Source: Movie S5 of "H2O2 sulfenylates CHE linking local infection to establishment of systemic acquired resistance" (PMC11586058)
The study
The authors infect part of an Arabidopsis thaliana plant with the bacterium Pseudomonas syringae pv. maculicola (Psm) ES4326, with or without the effector AvrRpt2, and ask how a local infection affects untreated tissues. They measure defence hormones, reactive oxygen species (ROS) and resistance in treated and untreated leaves.

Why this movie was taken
It follows ROS signalling at the whole-plant level. The plant carries GRXS13p:LUC, luciferase driven by a ROS-responsive promoter; in this greyscale image, brighter is taken to mean more reporter light. Half-leaves were inoculated with virulent Psm ES4326 (OD600 = 0.01), without AvrRpt2. There is one panel, a rosette; two upper leaves, left and right, are labelled 'Local half'. The exact border of the inoculated halves is not drawn. The uninoculated half of a treated leaf is called neighbouring systemic tissue; other, untreated leaves are distal. The printed clock runs from 0 to 48 h over 49 frames, so about 1 h per frame if evenly spaced. No scale bar is given.

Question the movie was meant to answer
Does ROS reporter signal change after half-leaf inoculation with this strain, and if so, where and when?

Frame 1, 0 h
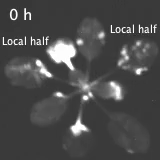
The plant is an Arabidopsis rosette whose leaves join through petioles and veins at a short stem around the shoot apex, so a local infection could reach other leaves by vascular or cell-to-cell routes. Its cells carry the GRXS13 promoter driving luciferase. GRXS13 is a glutaredoxin gene that restrains ROS and is itself an early salicylic-acid-induced gene (PMC4677692), so light may report salicylic acid as well as ROS. It lags behind both by the time needed for transcription and translation, and also depends on luciferin, oxygen and ATP.

Virulent Psm normally triggers pattern recognition at the cell surface but dampens it with effectors and coronatine. Without AvrRpt2, it should not trigger the strong RPS2-dependent response. The experiment asks whether this weaker recognition still raises the reporter in the inoculated halves, the neighbouring halves or distal leaves.

At 0 h the plant is not uniformly quiet. Most blades glow faintly. The labelled large left leaf is bright along one side of its base and the labelled upper-right leaf is speckled. A small unlabelled upper-left leaf is largely saturated, and other unlabelled leaves carry intense patches at blade bases, margins or one tip. Such scattered signal, already present in distal leaves, is too early to credit to a spreading immune signal. Handling stress, wounding or pooled luciferin are probable causes. This is the baseline for judging later change, and saturated areas could hide further increases.

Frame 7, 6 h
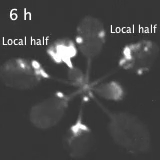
The plant is doing two things at once: the early glow fades in most tissues and then levels off, while GRXS13 promoter activity rises in a few confined patches. The shoot centre, most blades and the distal band at one young leaf's tip lose about half their light by 3–4 h. After that the centre and tip band hold steady and the faint blades recover slightly. Firefly luciferase activity in Arabidopsis has a half-life of about 4.6 h (PMC6613265), so turnover after handling could explain much of the fade, and falling luciferin supply probably adds to it. A second plant in the study, with whole leaves given the same strain, fades over the same hours, which also points to a general settling.

Against that decline, the large left leaf gains a new focus in its upper half from about 3 h, and the upper-right leaf brightens along one side from about 4 h while spots elsewhere on it fade. Substrate loss alone cannot explain these opposite changes. Cells there are probably responding to bacterial patterns or infiltration damage; no mock control separates these. No rise spreads into distal leaves.

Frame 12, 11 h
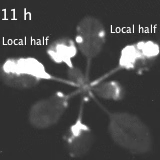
The inoculated halves now mount a strong, tissue-wide GRXS13 response without AvrRpt2. In the large left and upper-right leaves, separate foci grow and merge between 7 and 11 h until most of one half saturates, which fits the left label belonging to the large left leaf. This delayed, accelerating rise makes infiltration damage alone less likely. Cells are probably responding to bacterial patterns and effector activity, with oxidative and hormone signals driving the promoter.

The neighbouring halves stay much dimmer, so activation largely respects the midrib, apart from some spread near the upper-right blade's base.

From about 10 h, both treated leaves' petioles brighten, most strongly toward the stem. Because the gain is not greatest beside the glowing blade, glare is a poor explanation; petiole cells are probably activating the promoter in response to an exported signal. No travelling front is resolved.

Distal blades remain low, although the faint glow of several rises by about a third to nearly double between 6 and 11 h, evenly and without foci. This begins before the petioles respond, and the study's whole-leaf Psm plant shows a similar gain, so it is more likely a general change in light output or daily regulation than an arriving signal. The young right leaf sharpens its pre-existing tip band from 7 h, so this too is weak evidence for systemic signalling.

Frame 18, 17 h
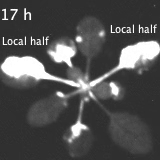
The immune response now extends beyond the inoculated leaves: the GRXS13 reporter switches on strongly down their petioles and into the rosette's core. Both treated petioles brighten steeply between 10 and 14 h, while the shoot centre rises mainly from 12 to 15 h and then more slowly. This order, with the centre about an hour or more behind, fits a signal exported from infected tissue, probably through the phloem, with ROS relayed or made anew by receiving cells. Its carrier cannot be identified here; N-hydroxypipecolic acid is one candidate from other work (PMC10611778).

Distal petioles respond selectively. The lower one brightens from about 11 h, ahead of the centre, peaks near 14–15 h and is already weakening, while the lower-right one rises near its base from 12–13 h, together with the centre. No simple front is resolved. Their blades change little. Unequal vascular connections could explain this. The young right leaf's tip band also saturates, but its earlier activity keeps the cause uncertain.

The inoculated halves fill in and saturate, hiding further increases; neighbouring halves gain mainly along the border, where glare may contribute. Several older spots fade, arguing against a plant-wide rise in luciferin.

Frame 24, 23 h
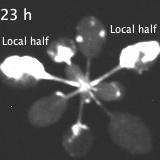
The immune response is shifting inward: GRXS13 reporter activity grows around the shoot centre while the treated petioles pass their peak. The core keeps rising through this interval, and from about 20 h it broadens into the bases of the youngest leaves; by 22–23 h a short streak reaches toward the young right leaf. Meanwhile both treated petioles dim, mostly along their middle stretches, and the lower petiole weakens too. These opposite trends argue against plant-wide luciferin loss. Petiole cells are probably activating the promoter only transiently, while young central tissues, which are strong phloem sinks, keep receiving or making the inducing signal.

Most distal blades stay low; the upper leaf gains only a small tip spot. The young right leaf's tip band shrinks to a spot between 19 and 20 h. Luciferase lost at its usual rate would fade over several hours (half-life about 4.6 h, PMC6613265), and the lower-left leaf moves in the same hour, so tilting of the young leaf may have hidden part of the band. The lower-left leaf's basal spot vanishes and returns as that leaf shifts, so it was probably hidden.

In the upper-right inoculated leaf, a dim gap opens near the border from about 18–19 h and widens, where cells may be downregulating the promoter or failing metabolically.

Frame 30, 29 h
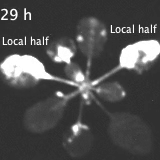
Nearly the whole plant fades together before activation resumes in particular leaves. The core and many other tissues brighten slightly to 24 h. By 27 h the core has lost about a third of its light, and the treated petioles, the lower petiole and most faint distal blades lose about a quarter to a half. The study's whole-leaf Psm plant fades over the same hours. The core's decline is therefore not good evidence that the promoter shuts off locally behind an advancing signal. A shared cause is likelier, such as clock or light control of the promoter, or changing luciferin or ATP supply.

Out of this fade, cells at the base of the small young leaf beside the left treated petiole activate strongly from 27 h, saturating by 29 h, and a second focus appears just below the centre at 28–29 h. The core itself stays level, so these gains are local. Such young sink tissue probably receives phloem-borne signal, although developmental or circadian regulation is possible without a mock plant.

The upper distal leaf's petiole strengthens and its midrib emerges by 28–29 h while its marginal spots fade. This vein-aligned gain is the clearest entry into an untreated blade so far, and supports a vascular route.

In the left inoculated half, dim patches open at 28–29 h, probably from promoter shutdown or failing cells.

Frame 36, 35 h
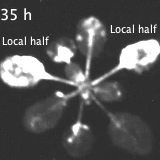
The immune response now enters tissue that was never inoculated, as the left leaf's neighbouring half and several distal leaves switch on the GRXS13 promoter. In that half, foci near the outer margin strengthen from about 30 h and merge into a saturated band by 34–35 h, while a dimmer strip persists nearer the midrib. Glare would be strongest at the border, so these cells are probably responding themselves, to a mobile signal or to bacteria that have spread.

In the upper distal leaf, the petiole brightens first; tip tissue and midrib then rise together from about 30–31 h and steepen from 32 h. The petiole's lead is consistent with vascular delivery. The tip does not lag behind the midrib, however, so either delivery along the vein outpaces the hourly frames or tip cells are more responsive. Weaker activity appears at the lower-right leaf's base from about 32 h and near the lower-left leaf's tip from 33 h.

The right treated petiole also re-brightens, so petiole activation is recurrent rather than a single transient. Renewed export could explain this; with the first rise about 20 h earlier, so could circadian gating.

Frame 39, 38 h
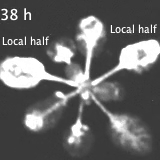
The plant's immune response now becomes widely systemic, with GRXS13 promoter activity rising steeply in three large distal leaves at nearly the same time. In the lower-right leaf, cells at the base respond first. The midrib follows by 36 h and branching veins by 37 h, then the signal blurs between the veins by 38 h, as expected if an inducing signal leaves the vasculature and reaches the mesophyll. The upper leaf's petiole and tip saturate.

The lower-left leaf differs: its tip brightens before its midrib is strong and saturates by 38 h, while most of its blade stays dim. Vein signal may therefore lag behind delivery, or tip cells may be more responsive.

My emphasis on phloem needs tempering, because large leaves usually export through it; xylem flow or a cell-to-cell ROS relay along veins is also possible. The near-synchrony, with both treated petioles brightening too, suggests renewed export or shared circadian gating. Meanwhile the left neighbouring half fills in further, but the gap in the right treated leaf persists.

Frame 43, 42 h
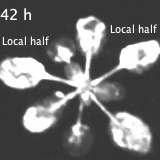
Systemic immune activation now fills whole distal blades, as GRXS13 promoter activity moves from the veins into the leaf tissue between them. In the lower-right leaf, the vein pattern blurs by 39 h, separate patches ignite at 40 h, and they merge until much of the blade saturates by 42 h, leaving a dimmer strip along the midrib. Patchy ignition suggests that mesophyll cells cross a threshold and then amplify the response, probably through ROS and hormone feedback, rather than passively receiving a diffusing signal.

In the upper and lower-left leaves, activation instead spreads from the tip toward the base, while a dim gap widens in the upper leaf's tip. Cells that responded early there are probably shutting down the promoter.

The shoot core, level or fading since 27 h, starts to brighten again at about 38 h, and the two young leaves gain slowly from their bases. Young tissue is therefore joining a second rise, though far less steeply than the large blades. The lower leaf's foci weaken, so the response remains selective. Treated petioles also dim slightly as distal ones brighten, so shared circadian gating alone is a poor explanation. In the left treated leaf, narrow dim tracts lengthen, from promoter shutdown or failing cells.

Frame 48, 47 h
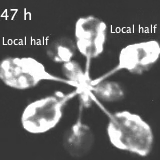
Immune activation in the distal leaves is now a wave that switches off behind itself: tissue along the veins, often early to respond, loses GRXS13 promoter activity while the margins stay on. In the lower-left leaf, activation runs down both margins from the tip and nearly encircles the blade by 45 h, as the basal midrib fades and a dim tract extends tipward. The lower-right blade's interior and the upper leaf's midrib and base also dim, along with their petioles. Cells there probably repress the promoter as their redox state recovers, though local luciferin depletion is possible.

The shoot core continues its rise to near saturation, and new foci appear in the young leaf beside the left treated petiole from 45 h and the young right leaf by 46–47 h. The core's first rise began near 12 h and this one near 38 h, roughly a day apart, which keeps circadian gating open, perhaps combined with renewed signal delivery.

In the left treated leaf, dim tracts widen around bright islands, mainly toward the tip and in the neighbouring half. Because uninoculated leaves fade similarly, cell death is not required, but infected cells may be failing.

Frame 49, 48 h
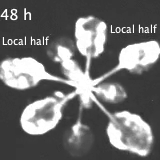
The rosette's youngest tissues change most in this hour, on top of a brightening shared by much of the plant. Light from the GRXS13 reporter saturates the shoot core and most of the young leaf beside the left treated petiole. In the young right leaf, mid-blade foci fuse into a saturated band joined to the core by a bright streak, while its tip nearly doubles but stays dimmer. Growth from existing foci suggests that cells amplify ROS or hormone signalling locally once past a threshold.

Most other unsaturated tissue gains as well, typically about a fifth. Even the lower leaf's petiole and dim blade brighten, and the study's whole-leaf Psm plant does the same in this hour. Part of the surge is therefore probably general: a clock or light effect, or more luciferin or ATP. A weaker shared brightening came at 24 h. That daily spacing fits circadian regulation, but a mock plant would be needed to establish it.

Dim areas in both treated leaves shrink as bright islands join. A general gain could push them past the display limit, so this does not show renewed promoter activity. The remaining light does need ATP and oxygen, so these areas probably still contain some living cells.

At 48 h, the response without AvrRpt2 is systemic but uneven, and young leaves are still brightening.

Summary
The plant converts a local infection into body-wide signalling: infected cells activate redox- and defence-linked genes and probably export signals that connected tissues relay or amplify. The GRXS13 reporter follows this with a transcriptional delay. After a patchy start that faded by 3–4 h, foci appeared in the treated leaves from 3–4 h and merged into a strong one-sided response by 11 h, which was largely confined by the midrib. Treated petioles brightened from about 10 h and the shoot core mainly from 12–15 h. Between 24 and 27 h almost all tissue dimmed together. From 27–35 h, a young leaf base, the upper leaf's petiole, midrib and tip, and the left neighbouring half activated. Three large distal leaves rose steeply between 35 and 42 h, by two routes: veins outward in the lower-right leaf, mainly tip to base in the others. The core rose again from 38 h. By 47 h, interior or vein-associated tissue was dimming while margins stayed active, and at 48 h young leaves surged within a plant-wide brightening. The vein-aligned pattern fits vascular transport or cell-to-cell relay along veins, probably followed by local amplification; the carrier is unknown.

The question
Yes, reporter signal changes, first in the inoculated halves (6–11 h), then in treated petioles and core (10–17 h), the left neighbouring half (30–35 h) and distal leaves (mainly 35–48 h). The 0, 17, 29, 42 and 48 h frames show this sequence. The right neighbouring half changes less clearly, and the lower leaf's blade stays mostly dim. The movie answers where and when clearly for this plant's reporter, but only partly for ROS and cause. GRXS13 also responds to salicylic acid (PMC4677692), so promoter activity is not ROS itself. Without a mock-inoculated plant, infiltration damage, clock effects and luciferin supply remain open, and saturation hides amplitude. It shows that AvrRpt2 is not required for a systemic rise, in line with other work in which virulent Psm ES4326 raised PR1 in distal leaves (PMC7532762). In the study's half-leaf AvrRpt2 plant the treated leaves saturate earlier, by about 6 h, and distal blades stay low to 48 h, but one plant each, on displays that may differ, cannot support a comparison of strength.

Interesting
Shared daily changes: dim tissue throughout this plant brightened near 24 h, fell by about a third by 27 h, and brightened by about a fifth at 48 h. The whole-leaf Psm plant did so at the same hours, and one of its untreated midribs lit up at 36–37 h, when this plant's distal veins did. Clock or light control is possible; pattern-triggered immunity is clock-regulated in Arabidopsis (PMC3205005). So are luciferin or ATP supply, imaging conditions, or an equal delay after inoculation. Confidence is high that the changes are shared, low for the cause. Shift inoculation time, and include mocks, clock mutants and a constitutive luciferase.

Switch-off behind activation: distal interiors dimmed by 47 h while margins stayed bright. Cells may become refractory as redox state recovers. The pattern is clear; its cause is uncertain. Re-supply luciferin, image a direct ROS sensor, and test viability and bacterial numbers.

Selective distal response: the lower leaf's petiole rose early, yet its blade never activated broadly, unlike three other large leaves. Vascular connection or leaf age could set competence; after herbivory, induction in Arabidopsis is strongest in leaves sharing direct vascular connections, though not confined to them (PMC4399992). Confidence is moderate for one plant. Map vascular connections with dye, vary which leaf is inoculated, and compare resistance leaf by leaf.

